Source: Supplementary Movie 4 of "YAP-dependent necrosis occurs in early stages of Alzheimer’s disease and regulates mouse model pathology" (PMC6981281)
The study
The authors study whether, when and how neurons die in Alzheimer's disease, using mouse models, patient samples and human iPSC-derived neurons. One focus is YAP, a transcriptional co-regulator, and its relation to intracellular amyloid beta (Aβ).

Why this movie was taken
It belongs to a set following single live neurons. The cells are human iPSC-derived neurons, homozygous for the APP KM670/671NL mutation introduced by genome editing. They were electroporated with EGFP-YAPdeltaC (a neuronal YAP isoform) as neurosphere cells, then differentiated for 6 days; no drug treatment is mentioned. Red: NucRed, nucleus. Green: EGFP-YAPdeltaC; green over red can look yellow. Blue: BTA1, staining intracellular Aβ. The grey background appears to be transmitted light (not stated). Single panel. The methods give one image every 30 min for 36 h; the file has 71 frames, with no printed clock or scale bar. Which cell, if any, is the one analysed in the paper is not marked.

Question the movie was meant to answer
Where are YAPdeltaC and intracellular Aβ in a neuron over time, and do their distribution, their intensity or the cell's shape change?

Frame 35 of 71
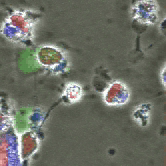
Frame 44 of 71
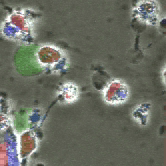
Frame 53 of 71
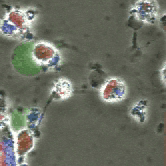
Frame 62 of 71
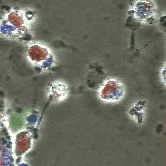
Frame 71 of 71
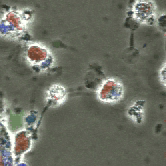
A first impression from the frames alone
The long-lived balloon loses all detectable EGFP abruptly and leaves a ghost outline. Frames show an EGFP-filled dome at frame 59 and no EGFP by frame 61; my earlier note places the loss in one half-hour interval. A faint round outline stays in place, so retraction does not explain it. The original neuron's lobe keeps its EGFP through the same step, which argues against bleaching or a display change. Inference: sudden permeabilisation released soluble YAPdeltaC while the nucleus and Aβ stayed, which fits necrosis better than apoptosis.

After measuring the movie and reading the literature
Swollen neuron balloon suddenly empties, leaving a ghost
In one dying human neuron, a green-filled balloon that lasted about 15 hours lost all visible green between two consecutive images while a faint outline stayed; the source paper already shows this same event.

What could not be tested comes first. No impermeant dye, caspase reporter or raw EGFP channel is available, so membrane opening and the type of death are inferred. The event is abrupt in one of three main EGFP balloons followed in Movies 4-6.

The first reader's observation is correct. The second YAPdeltaC neuron grows a green dome from about frame 29-30. It covers 424 pixels at frame 60 and is gone at frame 61. At a fixed spot inside it, green falls from 35.6 to 8.4, the background value, and never returns. That is one nominal half hour after about 15.5 hours of ballooning.

The serious rival is a slow fade crossing a display cut-off. The overlay is thresholded and the balloon had been dimming. The other neuron's lobe even shows a false dip of 56% at frames 62-63 before recovering. Three points still favour a real loss. Dimmer lobe pixels remain drawn later, the balloon's pixels vanish together and do not flicker back, and the paper's figure, rendered differently, shows a ghost without green. The transmitted-light evidence is weaker than it first looked. One profile test shows the bright rim going at the same frame, but a freer fit shows mainly a gradual fade with a small step, and a fixed-ring test was within noise.

The best reading is that this cell's envelope opened and soluble EGFP-YAPdeltaC escaped, while a phase-dark outline, the nucleus and BTA1-positive material stayed. I put this near 80%. Nuclear green relative to red also falls, from 0.736 to 0.655, but one of three other nuclei falls too, and overlay effects are possible. It hints at a cell-wide opening. Against that, the paper's Fig. 6b shows a balloon membrane positive for an ER dye in another cell. Necrosis over apoptosis is not shown: the cell had rounded and lost its processes long before, so late secondary lysis would look alike.

The main balloons of Movies 5 and 6 are still green at the last frame.

The source paper already reports the event. Its text says YAP is 'released by rupture' while Aβ remains, and Fig. 8b shows this same cell. What is left is timing to one frame, and a mismatch judged by eye: Fig. 8b puts the loss at 8-10 h, the movie at about 15.5 h. Permeabilisation after swelling is established in other cells. The finding is real, but ordinary and in print.

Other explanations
1. Slow decline crossing a display cut-off (about 12%). For: thresholded overlay, slow fade, eroding edge (688 px at frame 49, 424 at 60), lobe flicker at 62->63, mostly gradual phase change. Against: dimmer lobe pixels stay drawn, all balloon pixels go at once and never flicker back, Fig. 8b shows no green in the ghost.
2. Bleaching or a global display change (under 2%) as cause of the step: lobe and background continuous. Bleaching may explain part of the slow fade.
3. Retraction, focus or drift (under 3%): ghost stays in place, sub-pixel shifts near zero at the step.
4. Quenching of EGFP without leakage (about 3%): not tested.
Within the leakage reading: opening of a ballooned ER only (paper's view; the balloon membrane is ER-tracker positive in Fig. 6b) or a cell-wide opening (nuclear drop) is not settled. Apoptosis followed by secondary necrosis is not excluded.

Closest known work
Nearest: PMC6981281 (source, opened): same cell, same event, same basic interpretation. Left as new: only the timing to one frame and the phase and nuclear measurements.
- PMC10657445 (passages opened): swelling triggers NINJ1 oligomerisation, and NINJ1 then permeabilises the membrane in regulated necrosis; same order, fibroblasts, no YAP.
- PMC9754625 (passages opened): ballooned dying macrophages persist unruptured when NINJ1 clustering is blocked; pyroptosis.
- PMC12669966 (passages opened): NLS-GFP spills from ruptured nuclear blebs; same reporter logic, nuclear envelope.
- PMC11012149, PMC5341362 (passages opened): same group's TRIAD review and Huntington's study; no single-cell EGFP loss in the passages seen.
- PMC12384366 (not opened; abstract): rapid rupture and leakage in ethanol-killed HeLa cells.

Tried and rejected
- Sole display-threshold cause: disfavoured, not excluded; the lobe's false dip at 62->63 counts for it.
- Bleaching, splice, focus, drift: background, lobe and registration continuous; inter-frame difference at 61 (7.47) ordinary.
- Abrupt phase-fringe loss as strong independent proof: downgraded. Free-fit contrast shows mainly a gradual fade (10.1 to 5.6 at the step), and the fixed-annulus test was within noise. The halo trace in a check was discarded because registration on the nucleus made the annulus drift.
- True nuclear swelling or ghost expansion: not claimed; overlay removal and halo loss can shift both.
- EGFP left bound to Aβ: remnant count too noisy.
- Repeat in Movies 5 and 6 main balloons: not found.

